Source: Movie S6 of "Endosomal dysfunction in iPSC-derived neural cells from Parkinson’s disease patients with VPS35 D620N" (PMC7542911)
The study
The authors make induced pluripotent stem cells from blood cells of Parkinson's disease patients carrying the VPS35 D620N mutation and of healthy controls, differentiate them towards dopaminergic neurons, and study endosomes in them. VPS35 is part of the retromer, a complex that works in endosomal trafficking.

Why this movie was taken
It is the patient example of live imaging of early endosomes; a separate movie shows control cells. Living patient-derived neurons, about 42 days into differentiation, express RFP-Rab5a, a marker of early endosomes, shown here in greyscale (brighter means more RFP-Rab5a). The cultures also contain glial cells; the authors counted cells with long, thin processes as neurons and followed vesicles in the neurites. Single panel, confocal microscope, 37 °C. 60 frames, about 1 s apart; the printed clock runs from 0 to 58.952 s. Scale bar 5 µm. The rainbow bar above the clock is labelled Time; what it colours, if anything, is not stated.

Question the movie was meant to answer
How do Rab5a-labelled vesicles behave in the neurites of patient-derived neurons over about one minute?

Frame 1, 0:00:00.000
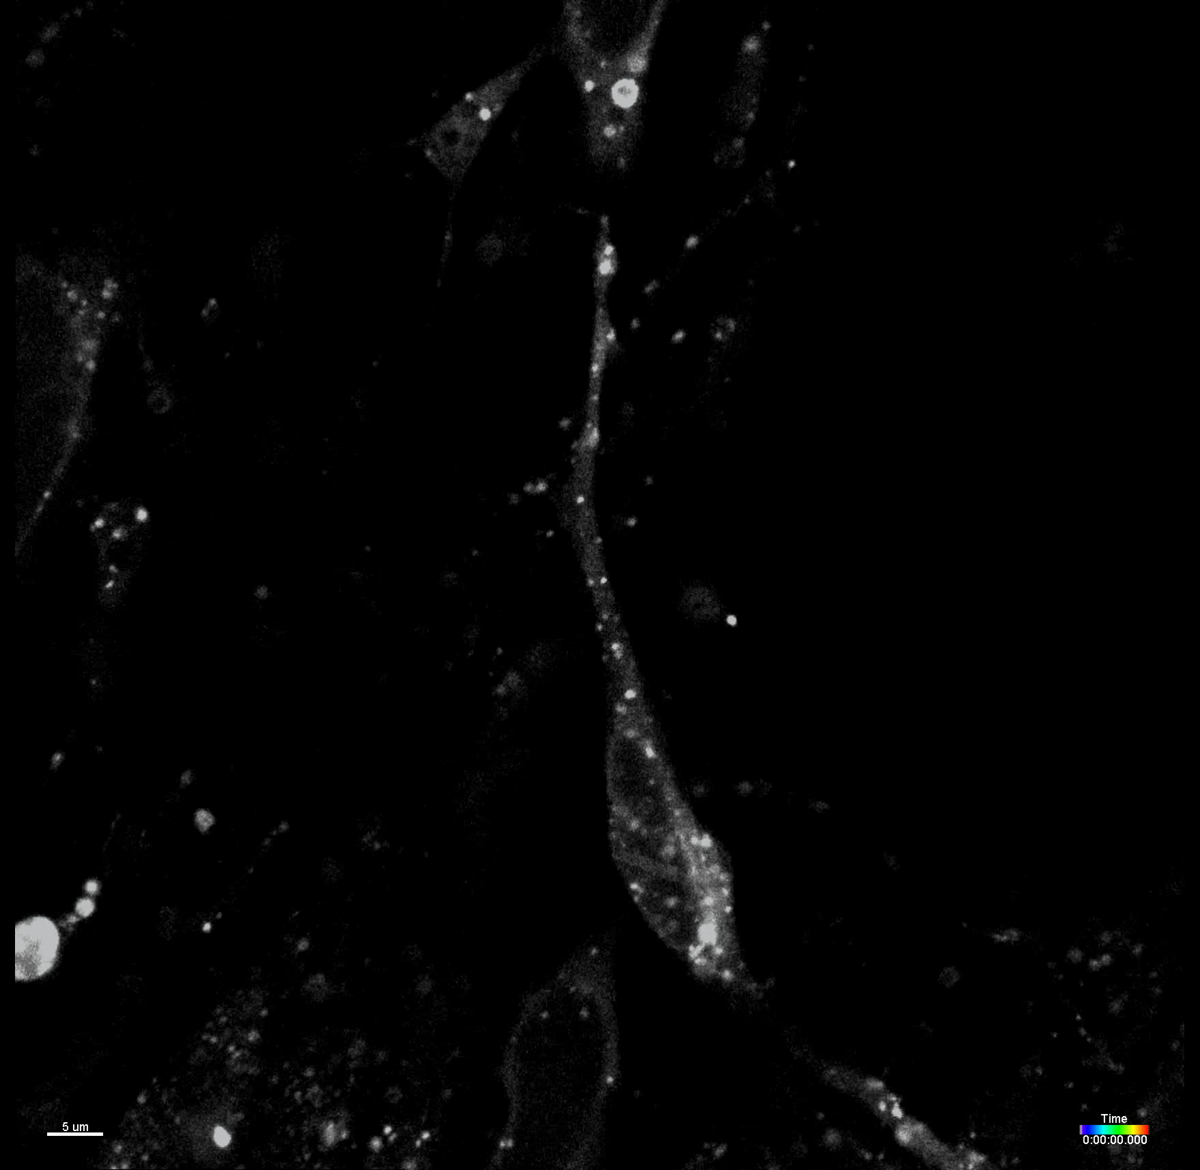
The spindle-shaped cell in the centre is probably a neuron, judging by its long thin process, and its early endosomes are marked with RFP-Rab5a. Rab5 in its GTP-bound form sits on endosome membranes and recruits the tethers and lipid kinases that let incoming vesicles fuse; inactive Rab5 stays in the cytosol. In neurons generally, dynein and kinesin carry these endosomes along microtubules, often in short, reversing runs. Retromer, containing VPS35, retrieves receptors from endosomes before they reach lysosomes, and in other cells D620N weakens its binding to the actin-regulating WASH complex (PMC4024763, PMC4110399). The movie asks how endosomes move in neurites that carry this mutation.

At the start, Rab5a is mostly in discrete puncta over a faint cytosolic haze. Puncta are spaced along roughly 45 µm of visible neurite, whose far end may be a true tip or the place where it leaves the focal plane. They gather most densely beside the dim area that is probably the nucleus, at the end of the soma that tapers into a second, faint process. That crowding would fit a microtubule-organising centre, where dynein delivers cargo. A neighbouring cell holds a ring about 2 µm wide, so Rab5a coats the membrane of a swollen compartment; fusion could produce this, but so could Rab5a overexpression. One still cannot show which puncta are moving, and without the control it cannot identify a mutation effect.

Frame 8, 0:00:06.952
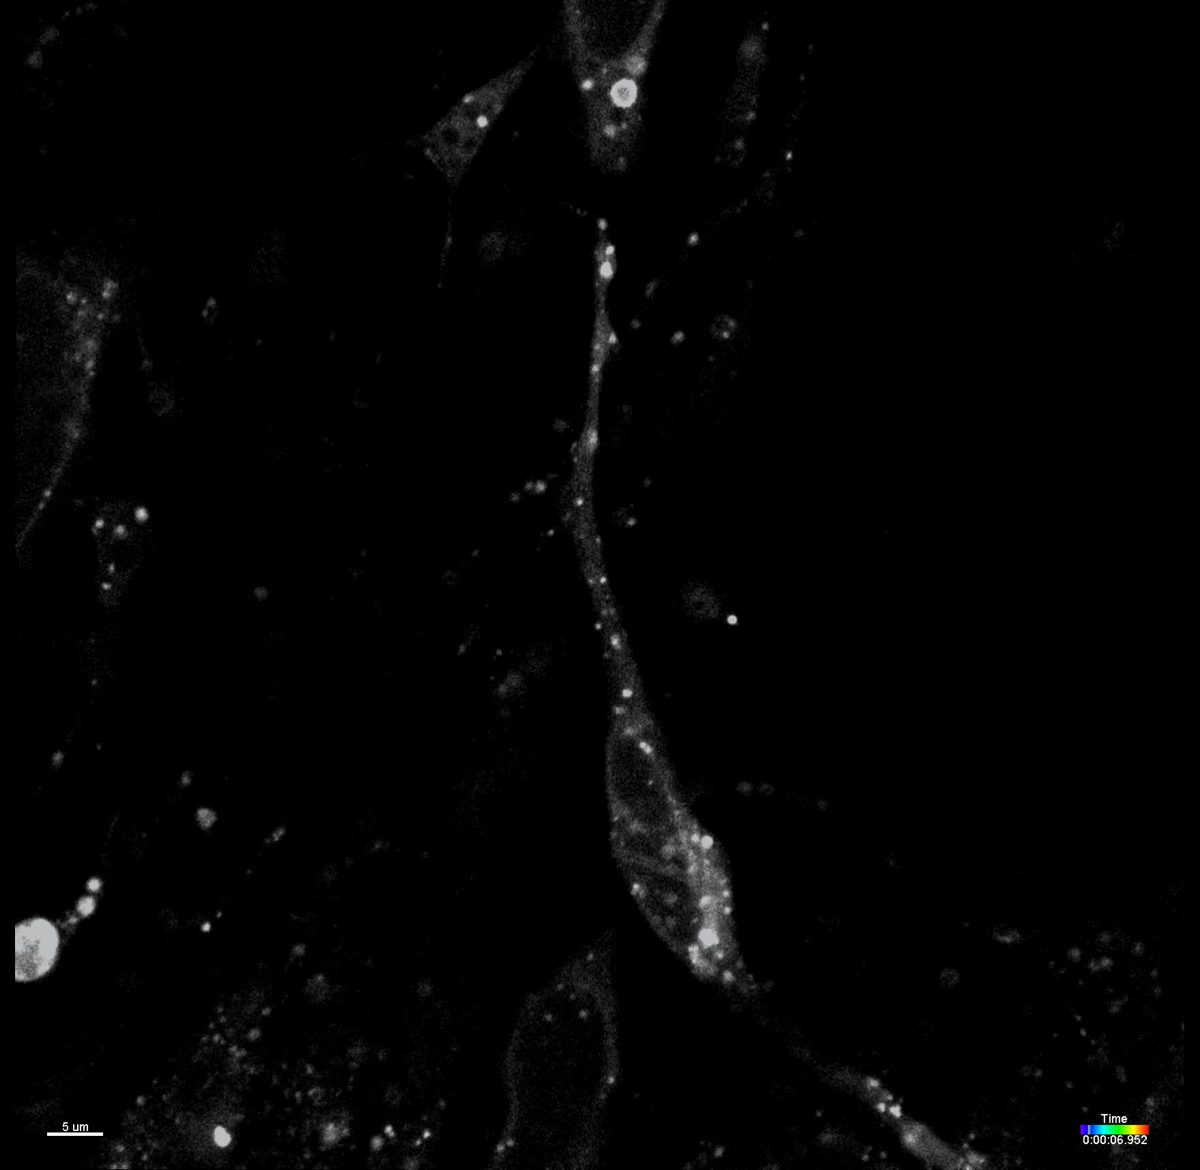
Over these seven seconds, most early endosomes in the neurite stay near their starting places, but one faint endosome makes a short directed run. Midway along the neurite it leaves its place about two seconds in, covers about 2 µm toward the soma in two seconds, and is then lost beside a larger, elongated Rab5a structure. At about 1 µm/s this is motor speed; in mouse hippocampal axons Rab5 endosomes average about 0.8 µm/s toward the soma and 0.5 µm/s away from it (PMC6385319). Dynein is the likely motor if microtubule plus ends point to the tip. Whether the endosome docked, fused or only overlapped cannot be seen.

Nearby, a brighter endosome shifts about 0.8 µm toward the soma within two seconds, waits, and returns to its starting place by the end, as opposing motors or an elastic tether would allow. Others move about 0.8 µm or less and are probably tethered, hemmed in by crowded cytoplasm or held between motors.

A punctum at the far tip becomes more distinct, and the cluster in the soma rearranges slightly; either could reflect local movement or shifts through the focal plane. The Rab5a-coated ring in the neighbouring cell is stable on this timescale. So short a window cannot link this behaviour to D620N.

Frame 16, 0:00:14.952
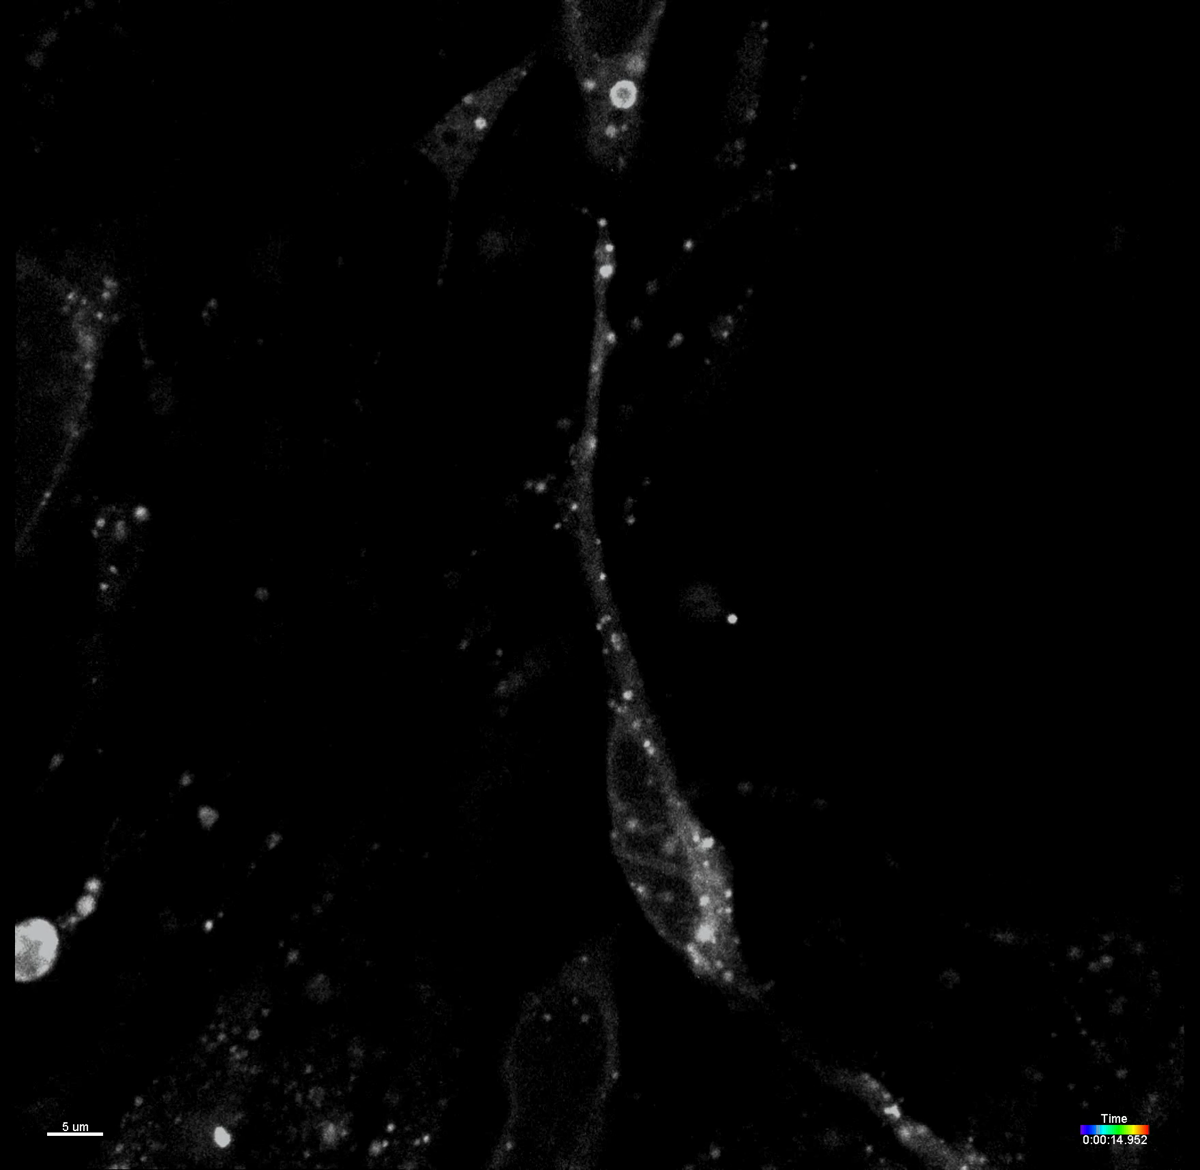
Early endosomes in the neurite stay mostly confined, while small neighbourhoods of them reshuffle. The larger Rab5a puncta near the distal tip move little over these eight seconds. One midway along the shaft jumps back and forth by 0.7–0.8 µm within single seconds, yet ends only about 0.6 µm from where it began. That is how an endosome on a tether, or between balanced dynein and kinesin, would behave.

The clearest change is in the shaft between its midpoint and the soma. One of two side-by-side endosomes disappears late in the interval, leaving a single punctum. In a group about 3–4 µm nearer the soma, an extra punctum brightens, but it is already in view one to two seconds before the partner vanishes and approaches the group over about 1.3 µm in three seconds. The two are therefore probably different endosomes, and the lost one more likely left the focal plane, fused with its neighbour, or moved off unseen between frames.

Beside the probable nucleus, two adjoining endosomes tilt slightly but remain distinct, so contact alone has not produced fusion. The bright cluster at the soma's edge changes outline, probably as crowded endosomes slide past one another. The neighbouring cell's ring persists.

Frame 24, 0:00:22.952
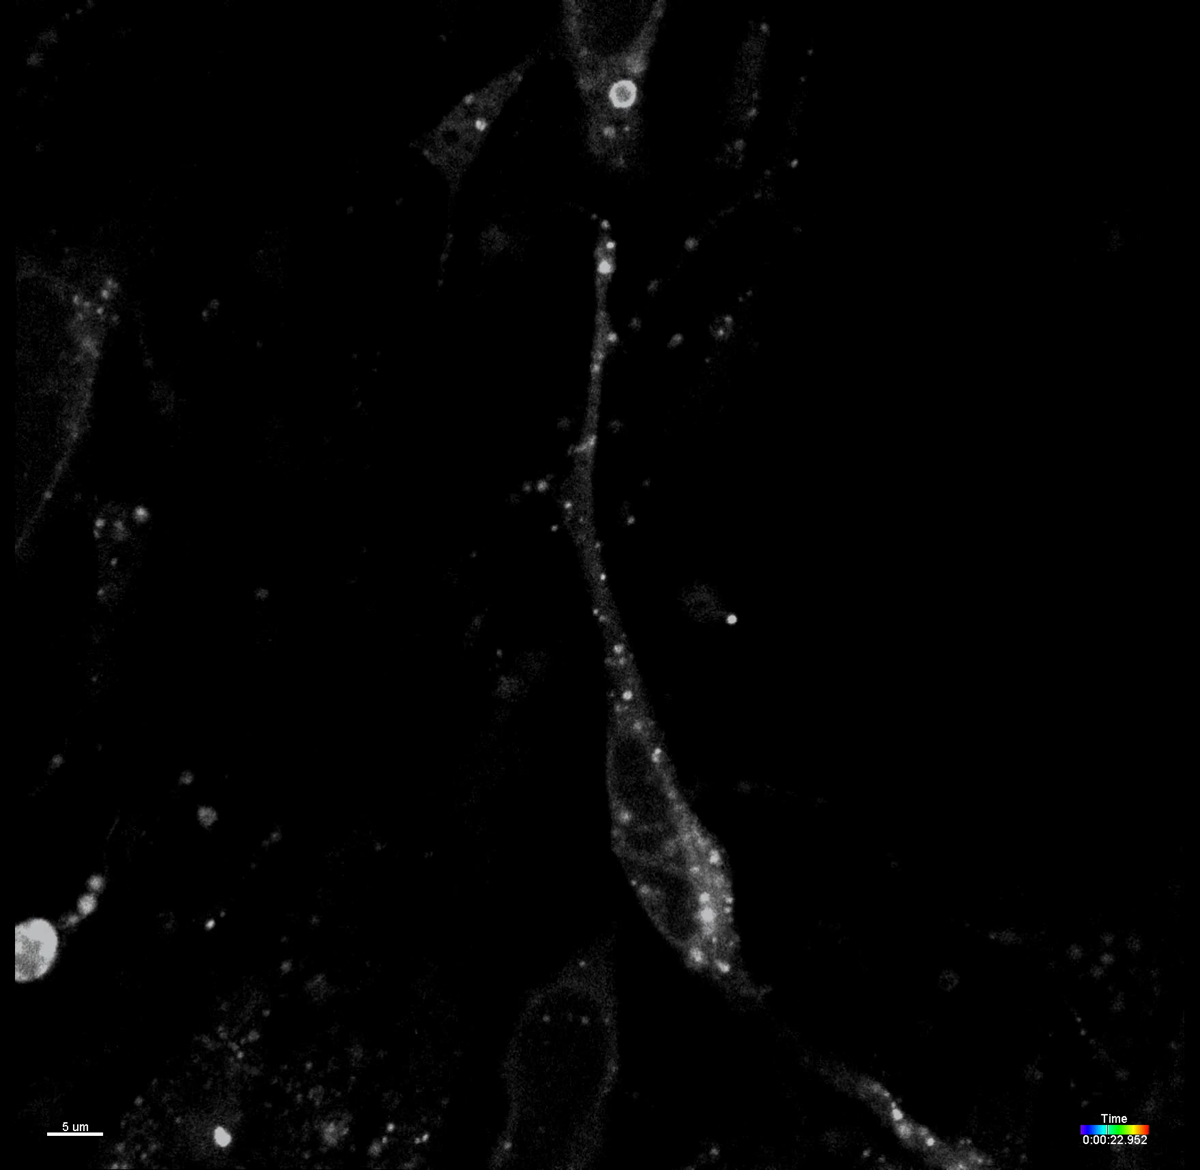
A few early endosomes now make directed moves of about 1 µm or more while their neighbours stay held. The largest shift is in the soma: the biggest Rab5a mass of the dense cluster slides about 1.6 µm toward the neurite side in roughly five seconds, at about 0.3 µm/s, closing on a smaller bright endosome that hardly moves. Because its neighbours stay behind, the mass is probably being pulled on its own rather than carried by a general flow of cytoplasm.

The pair beside the probable nucleus slides together about 1 µm along the soma's edge, away from the neurite, mostly within the first few seconds. Endosomes moving as a unit are probably tethered to each other or on the same track. By the end they overlap almost as one punctum, which could be docking, fusion, or one lying over the other.

At the soma's edge, a bright Rab5a spot shifts about 1.5 µm nearer the dense cluster, some 1 µm of it within one second. That speed fits a brief motor run, probably by dynein if microtubules converge there.

At the base of the neurite, puncta shift by about 1 µm, some toward the soma and some away, consistent with opposing motors. Endosomes farther along the shaft and at the tip move 0.5 µm or less, and the neighbouring cell's ring persists.

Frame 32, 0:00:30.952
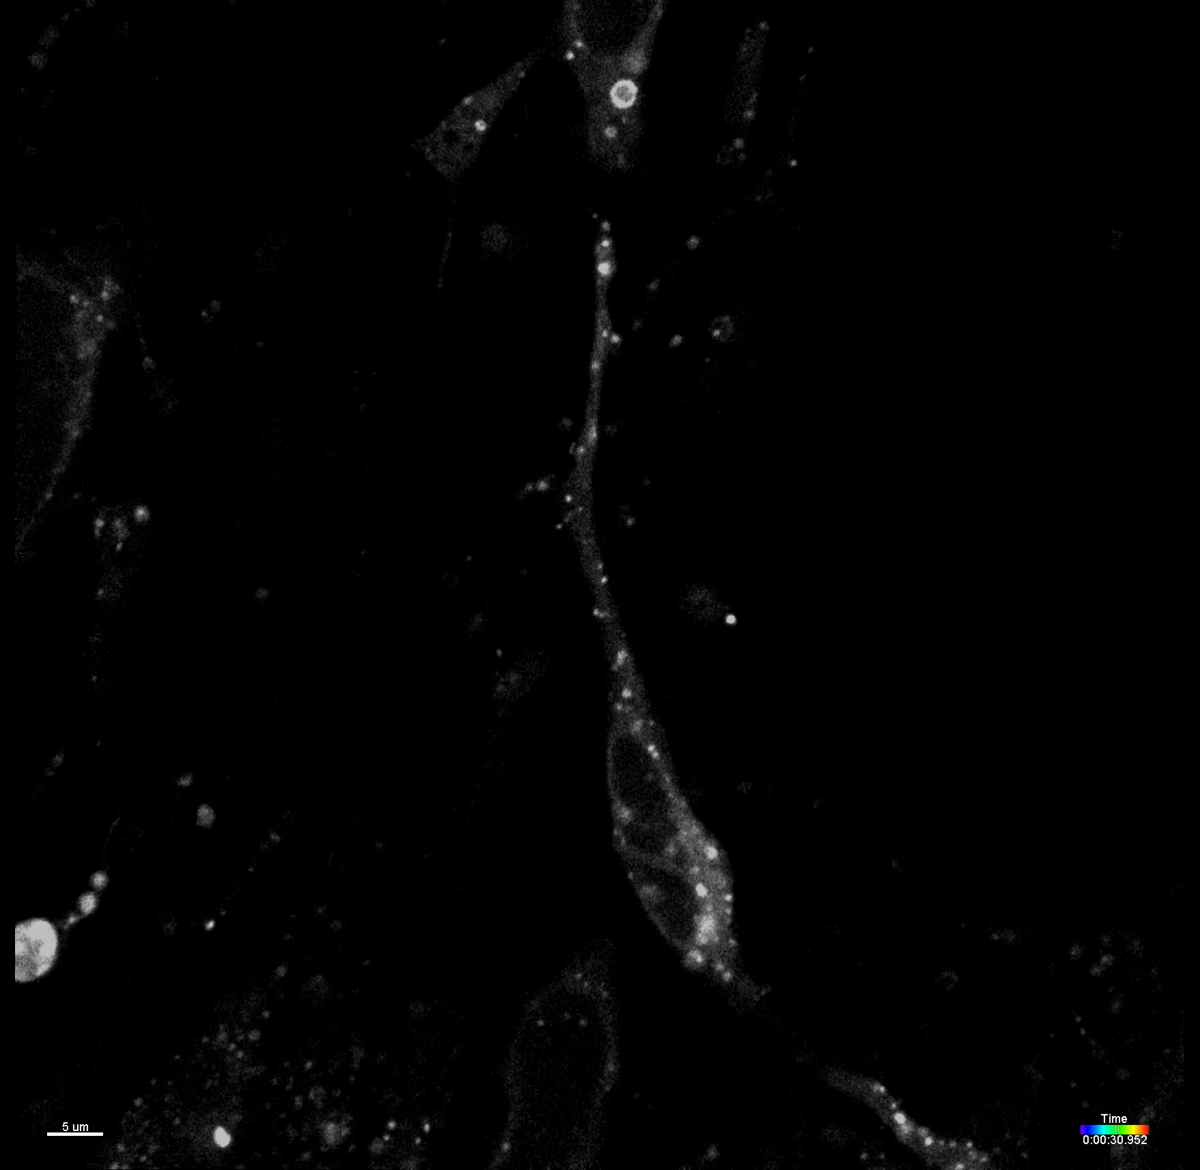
Most early endosomes in the neurite remain confined, but two small ones make runs in opposite directions. Nearer the tip, one covers about 2 µm away from the soma in two seconds and stops beside a bright endosome at a small side bulge. Between midshaft and soma, a faint one advances nearly 2 µm toward the soma in three quick steps over about four seconds, halting about 1 µm short of a stationary endosome. Runs both ways at up to 1 µm/s fit kinesin and dynein, although microtubule polarity here is unknown.

Midway along the shaft, an elongated Rab5a structure lying across the neurite gives way to two spots about 1.5 µm apart. An endosome may have stretched and divided, or two touching endosomes may have been pulled apart; membrane fission itself cannot be resolved here.

Beside the probable nucleus, the nearly merged pair separates again by the end, which weakens fusion and favours docking or overlap. In the soma cluster, the largest mass slides back about 0.9 µm while the bright endosome next to it begins to leave the other way, so their gap roughly doubles to about 3 µm. Near the base of the neurite, another drifts about 0.7 µm toward the soma, too slow for a sustained motor run.

In the cell with the ring, two puncta appear at its edge late in the interval, probably by moving into focus; the ring persists.

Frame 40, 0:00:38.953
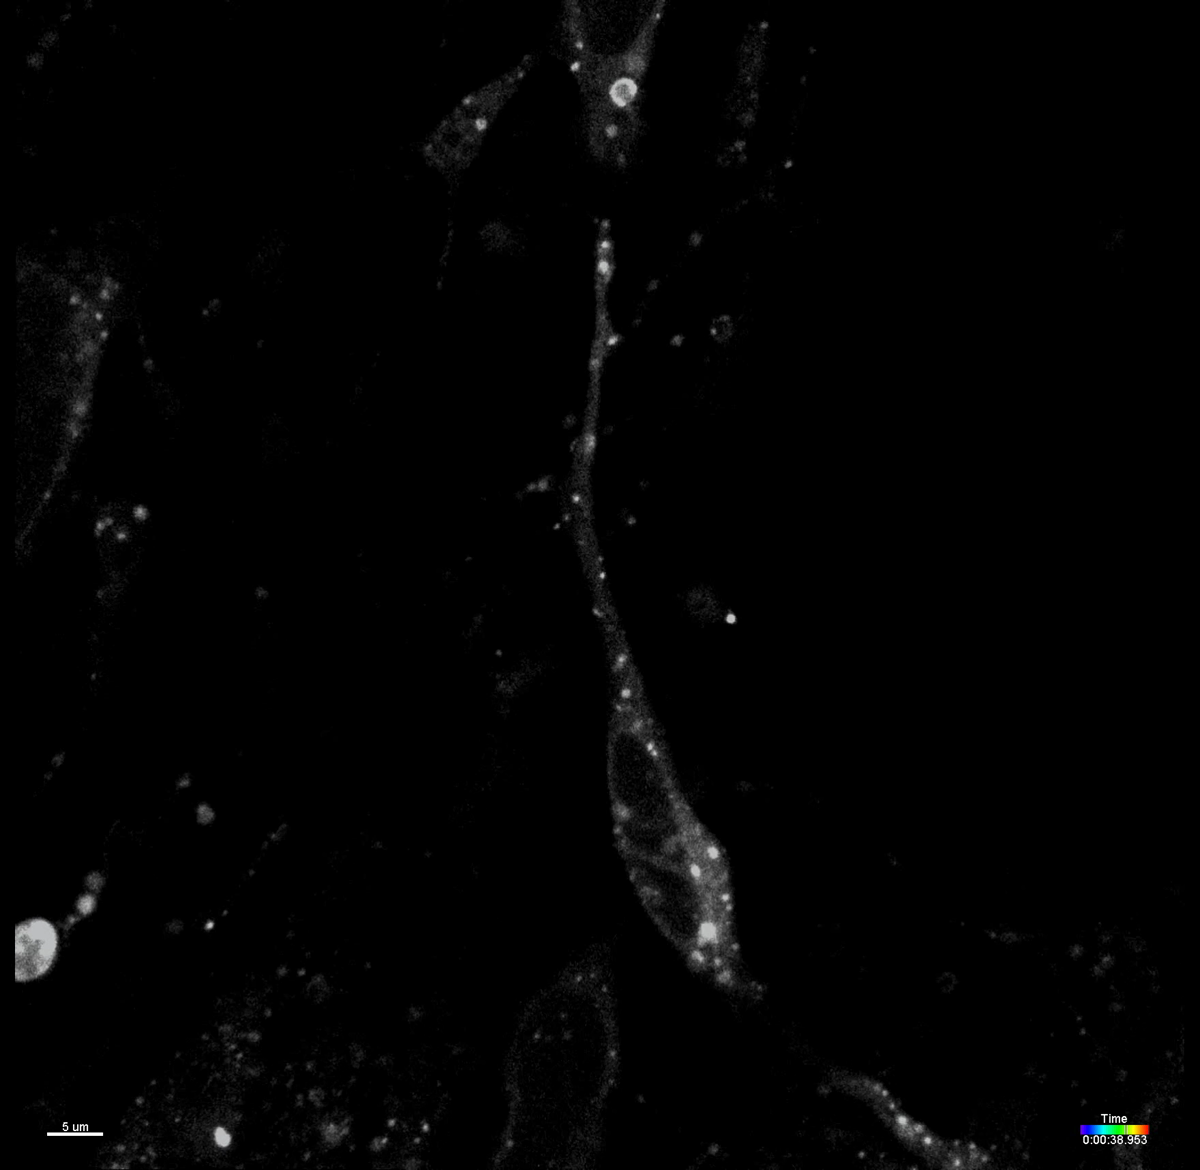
Slow, persistent transport now stands out in the soma. The bright endosome leaving the dense Rab5a cluster keeps going, covering nearly 2 µm toward the neurite side and widening its gap from the largest mass to about 5 µm. It advances gradually, at roughly 0.2 µm/s on average, so a motor is probably pulling against crowding or tethers; the steady direction makes random jostling less likely. The mass it left rounds up within about four seconds and stays compact, as endosomes pack together or fuse, which cannot be distinguished here.

Midway along the neurite, two spots about 1.5 µm apart give way to one between them. If these are the spots that separated earlier, repeated contact now seems likelier than a single division. Other shaft and tip endosomes mostly stay within 0.5 µm, still confined. The pair beside the probable nucleus remains two touching puncta, again favouring docking over fusion.

In the cell with the stable ring, one edge punctum shifts about 1 µm.

